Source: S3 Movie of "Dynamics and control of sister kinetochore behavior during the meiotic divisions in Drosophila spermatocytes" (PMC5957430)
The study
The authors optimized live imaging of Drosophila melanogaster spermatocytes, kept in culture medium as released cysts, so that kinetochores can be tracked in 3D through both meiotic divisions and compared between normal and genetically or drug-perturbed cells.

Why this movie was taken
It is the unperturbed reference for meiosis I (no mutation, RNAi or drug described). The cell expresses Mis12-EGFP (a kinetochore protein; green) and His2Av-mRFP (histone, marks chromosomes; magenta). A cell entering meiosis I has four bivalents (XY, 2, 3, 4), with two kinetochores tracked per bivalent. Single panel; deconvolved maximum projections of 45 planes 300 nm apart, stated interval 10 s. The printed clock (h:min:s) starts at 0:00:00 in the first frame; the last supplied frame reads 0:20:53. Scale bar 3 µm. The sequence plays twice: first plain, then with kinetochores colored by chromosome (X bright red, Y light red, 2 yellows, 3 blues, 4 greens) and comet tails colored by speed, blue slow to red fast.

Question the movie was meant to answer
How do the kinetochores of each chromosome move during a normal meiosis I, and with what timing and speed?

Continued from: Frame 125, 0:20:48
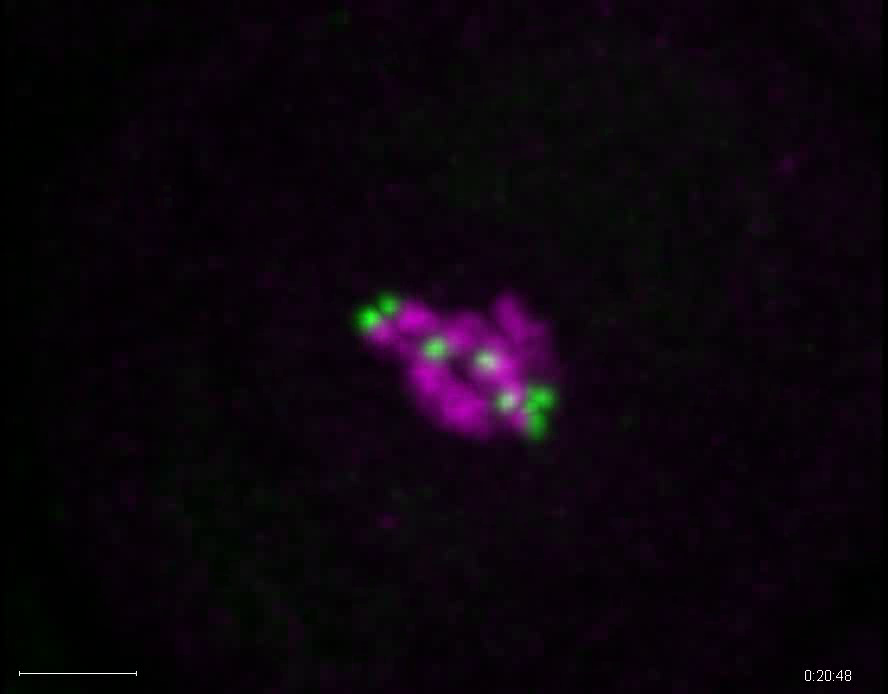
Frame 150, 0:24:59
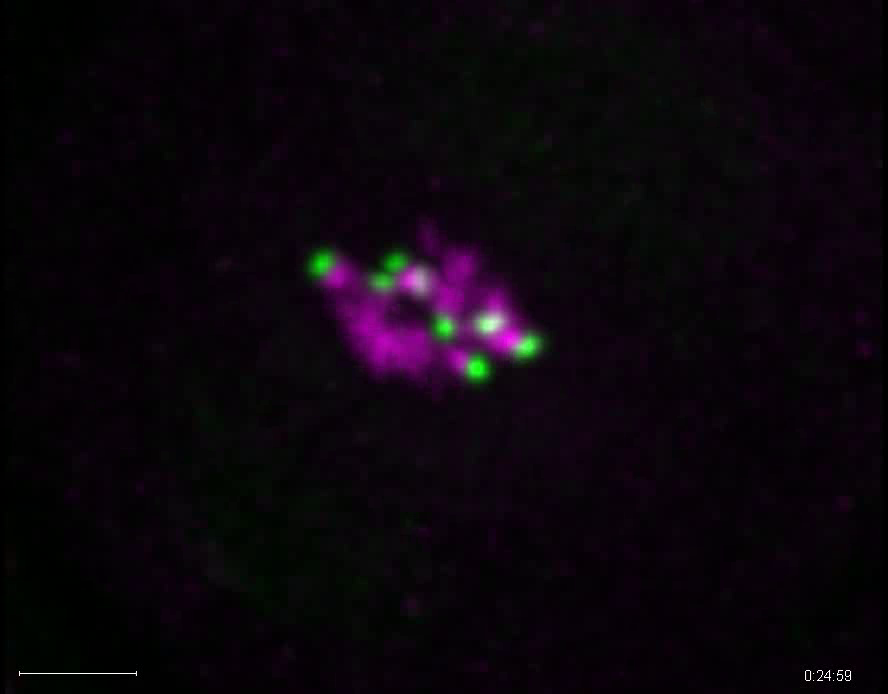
The spermatocyte now resolves clearly into a sustained four-and-four arrangement, so all four bivalents may be bioriented. From 0:21:28, one outer kinetochore and an inner trio face one pole, although the trio partly overlaps at times, and four kinetochores face the other. The trio forms as one of the paired outer kinetochores drops inward about 1.5 µm and the kinetochore that had left the crowded end draws level with it. The dropping kinetochore stays on its own side, so this is a change of position or attachment strength and not a switch of pole.

The array then stretches from about 5 to 6.9 µm by 0:23:39 and relaxes to 5.6 µm, averaging below 1 µm/min, far slower than the capture runs. The lower large bivalent is drawn into tips behind opposite kinetochores about 4.7 µm apart, so conjunction is probably bearing the load.

The side-hanging bivalent now appears to lie between opposing kinetochores, which open to about 3 µm by 0:22:20 before settling near 2 to 2.5 µm. Its thin free end is probably a trailing arm. Exact pairings remain uncertain, and the homologs have not separated.

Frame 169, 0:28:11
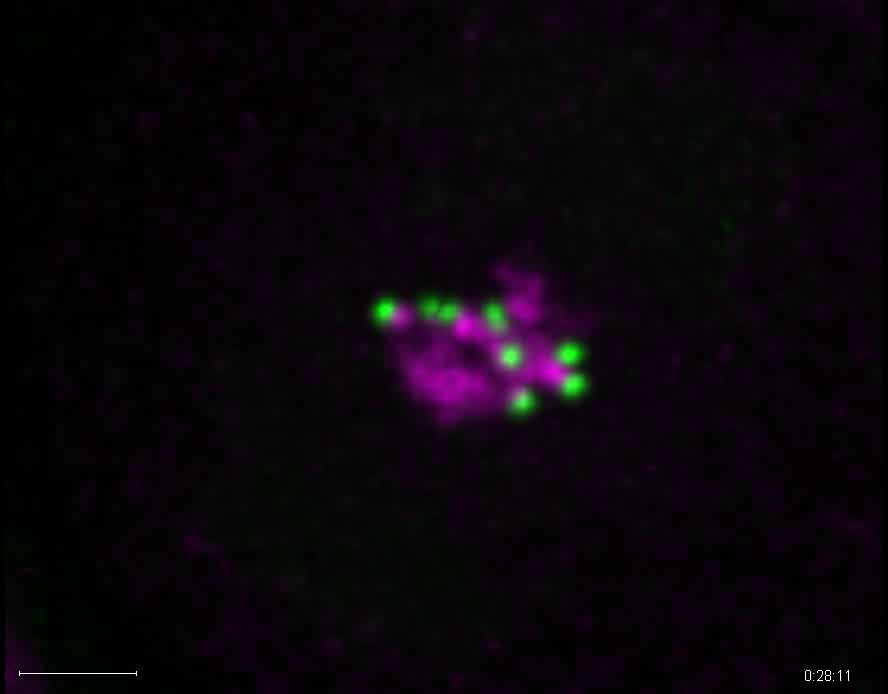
The spermatocyte is holding its bivalents in a sustained, metaphase I-like balance. Its Mis12 spots keep the four-and-four arrangement throughout, now nearly seven minutes after it became clear, which strengthens the case that all four bivalents are bioriented. The lower large bivalent stays about 4.6 µm between opposing kinetochores until 0:27:10, then relaxes to 4.1 µm, so pulling forces are nearly balanced and conjunction is probably still bearing load.

Adjustment continues within this order. One inner kinetochore moves poleward by 0:25:30, coming within about 0.9 µm of the outermost one, and stays near it without flipping the four-and-four count. On the opposite side, two neighbouring kinetochores sway between about 0.5 and 1.1 µm apart; they probably belong to different bivalents.

The whole array shifts nearly 2 µm while keeping its layout, so spindle or cell drift is likelier than poleward movement. Crowding still hides some pairings. Sisters remain unresolved and homologs joined; the cell may be completing its last attachments or waiting for the checkpoint to release anaphase.

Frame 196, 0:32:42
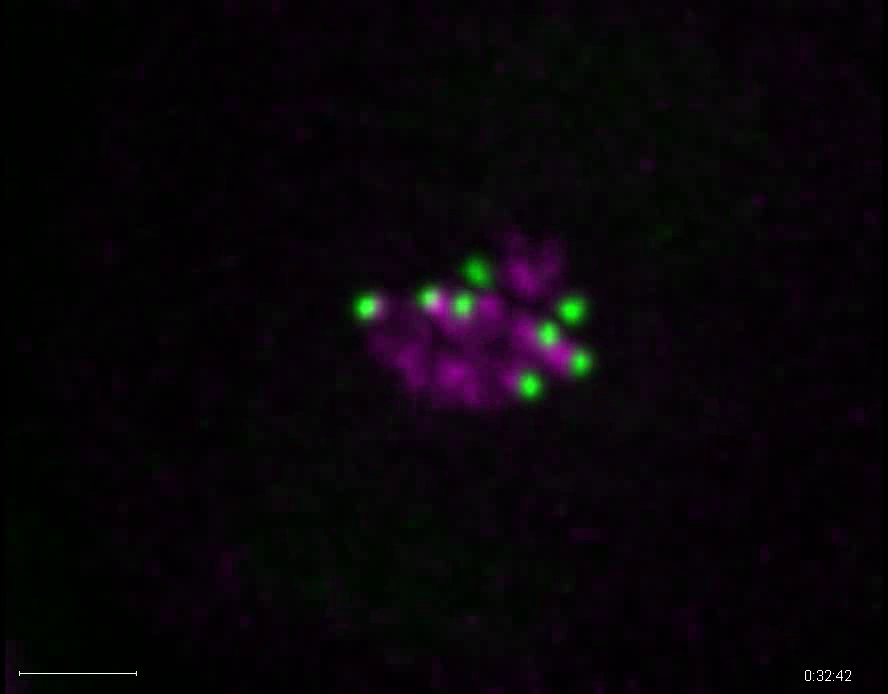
The spermatocyte maintains its metaphase I-like state, now more than 11 minutes after the four-and-four arrangement appeared, while its kinetochores sort more cleanly into two polar groups. The clearest change is between the innermost opposing kinetochores. They part from about 1.1 to 2.4 µm by 0:31:12, below 0.5 µm/min, then hold that spacing. The kinetochore on one side moves outward beside the upper chromatin, while the other closes in on its polar group. This slow approach to a plateau suggests forces settling into balance rather than anaphase, although these two may belong to different bivalents.

The lower large bivalent stays near 4.2 µm, then stretches to 4.6 µm after 0:31:52 as the whole array widens from about 5.0 to 5.6 µm. Both values lie within earlier fluctuations, so this is not yet evidence of anaphase. Its chromatin spreads and thins but still spans opposing kinetochores, so conjunction is probably holding. Two Mis12 spots on one side overlap temporarily before resolving again; all eight remain single, with no sign of sister splitting.

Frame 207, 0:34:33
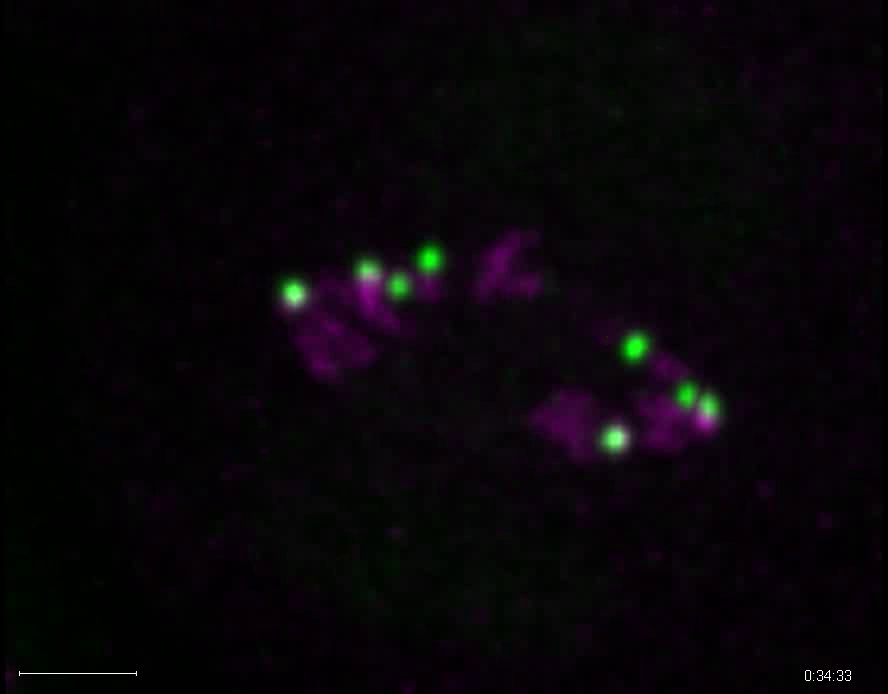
The spermatocyte enters anaphase I: homologs part and move to opposite poles. The prelude is uneven. From 0:32:42 to about 0:33:43 the lower large bivalent stretches from 4.7 to 5.9 µm, and a second large one probably from 4.1 to 5.3 µm, roughly 1 µm/min, while the other opposing kinetochores barely part. Then all accelerate within about 30 s. The distance between group centres grows from about 3.9 µm at 0:33:33 to 8.0 µm by 0:34:33, reaching roughly 6 µm/min over the last 20 s, or about 3 µm/min per group. This near-simultaneous release suggests a cell-wide trigger, probably checkpoint release and APC/C activating separase. In other work, separase cleaves the conjunction protein UNO, and a non-cleavable form blocks bivalent separation (PMC7529252). The early yielding of the large bivalents could be stretch before release or loosening linkage.

The lower large bivalent shows the split directly: a gap opens in its chromatin at about 0:33:43, leaving two masses that trail their kinetochores, now 9 µm apart. This supports my homolog assignment and its biorientation.

Each group keeps four single Mis12 spots, a balanced segregation with sisters travelling together. One chromatin mass lags about 2 µm behind the nearest kinetochore without a visible link, probably a trailing arm rather than a left-behind chromosome.

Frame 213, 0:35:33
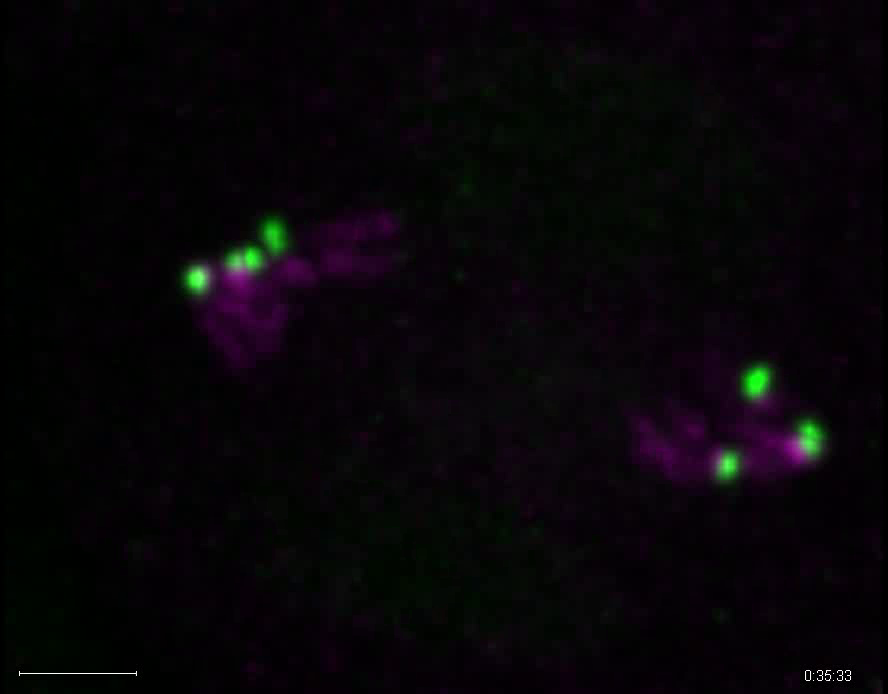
The spermatocyte carries its separated homologs through anaphase I, gradually slowing. The centres of the two kinetochore groups move from about 8 to 14 µm apart, with separation falling from roughly 7 to 5 µm/min. Shortening kinetochore fibres and spindle elongation could both contribute; without visible poles or tubulin, they cannot be separated.

One group compacts from about 3.6 to 2.2 µm because its rearmost kinetochore travels about 4 µm while its leader travels only 2.4 µm. The leader is probably nearing the pole, letting the others catch up. In the other group, two kinetochores of different chromosomes overlap as they converge.

The lagging chromatin moves along too and comes to lie in line with its group across a narrower gap, which strengthens the trailing-arm reading. It draws out into two parallel strands, perhaps sister arms freed of cohesion or two arms of one chromosome. Four kinetochores remain per group. One Mis12 spot is elongated, hinting at partly resolved sisters, but they still travel together.

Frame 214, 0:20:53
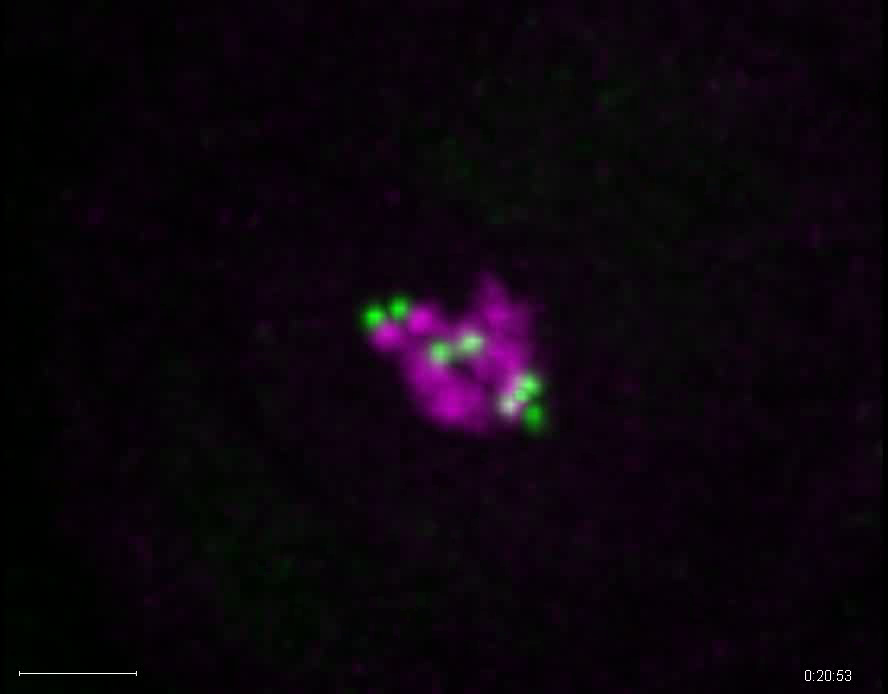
The homologs have not rejoined. The clock has returned to 0:20:53, so the movie is revisiting the same spermatocyte in late prometaphase I, about 13 minutes before anaphase. The four bivalents are again compact and joined, with an array about 5 µm long instead of two kinetochore groups 14 µm apart.

Eight Mis12 spots can be made out: four clustered at one end, and an outer pair plus two inner spots across the remaining chromatin. One inner spot belongs to the kinetochore that had just moved inward from the crowded end, and in the minute that followed both inner ones stayed on the outer pair's side. The four-and-four arrangement was therefore probably already taking shape here, with the side-hanging bivalent the last to turn.

Seen beside the outcome, this crowded state was resolvable: sustained tension, then near-synchronous release, gave four kinetochores per pole. No speed can be read across this jump.

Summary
Drosophila male homologs segregate without crossovers: conjunction proteins hold each bivalent together, so opposing pulls create tension. The spermatocyte begins in late prophase, with eight scattered Mis12 spots (0:00:00). Soluble His2Av drains mainly between 0:05:30 and 0:07:43 while the background outside rises faintly, very probably marking nuclear envelope breakdown. Kinetochores then move abruptly, probably as microtubules capture them, with the first strong stretch by 0:11:24. Bivalents repeatedly gain and lose tension; an apparent bipolar arrangement at 0:17:27 collapses within a minute, when one bivalent turns both homologs to one pole. The chromosome-coded repeat identifies it as XY.

XY reopens from about 0:19:10, and a four-and-four kinetochore arrangement takes shape by about 0:20:30, is clear from 0:21:28 and lasts 12 to 13 minutes. The large bivalents stretch slowly from about 0:32:30; at 0:33:43–0:34:05 all four accelerate apart, probably because checkpoint release lets separase end conjunction. By 0:35:33 two groups of four lie 14 µm apart. Sisters travel together, consistent with protected pericentromeric cohesion. A single frame at 0:20:53 precedes the coded repeat.

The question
The movie answers this largely. Erratic motion follows envelope breakdown, a balanced state lasts from about 0:21 to 0:33, and anaphase starts roughly 26–28 minutes after breakdown. In other work, saltatory movements also precede a stable metaphase plate, lasting 15–20 minutes (PMC7529252). Prometaphase runs reach 3–8 µm/min (0:11:24, 0:15:06, 0:16:06), whereas changes in the balanced state are mostly below 1 µm/min.

By chromosome, the coded repeat shows chromosome 3 as the first persistently stretched rod (0:15:06). Chromosome 2 makes the 8 µm/min run near 0:16:00, recoils and restretches. The tiny fourth is swept around and briefly stretched to about 5 µm near 0:18:00. XY orients last. In the balanced state, partner kinetochores lie about 4.2–5.3 µm apart for chromosome 2, near 3.5–4.1 µm for 3 and about 2–3.3 µm for XY and 4. In anaphase (0:34:15–0:35:15) all four pairs separate at about 6–8 µm/min, or 3–4 µm/min per kinetochore. These are projected estimates from one cell that miss motion in depth.

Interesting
1. Stretched bivalents recoil and reorient several times before stabilising (0:14:36–0:18:47). This could be tension-dependent error correction, or ordinary microtubule turnover. I am confident of the stretching and collapse, but not the cause. Partially inhibiting Aurora B while imaging tubulin should reduce releases if correction drives them.

2. Chromosomes 2 and 3 lengthen at about 1 µm/min for a minute or more before XY and 4 part, yet all four accelerate within about 30 s (0:33:43–0:34:05). The large bivalents may simply be more extensible under rising force, or their linkers may start to fail first. One separase-dependent switch could coordinate the final release; in other work, non-cleavable UNO blocks separation (PMC7529252). The timing is fairly secure for this cell, the mechanism inferred. Imaging tagged UNO or MNM with Mis12, bivalent by bivalent, would show whether linker loss precedes the slow stretch.

3. One lagging chromatin mass draws into two parallel strands behind a kinetochore that the coded repeat marks as a sex chromosome (0:35:33); a second unperturbed cell (S4 movie) has a similar trailing mass. The strands could be sister arms freed of cohesion while centromeres stay joined, or two arms of one chromosome. Confidence is low. Labelling one arm locus, with higher-resolution imaging and tagged cohesion proteins, would distinguish them.

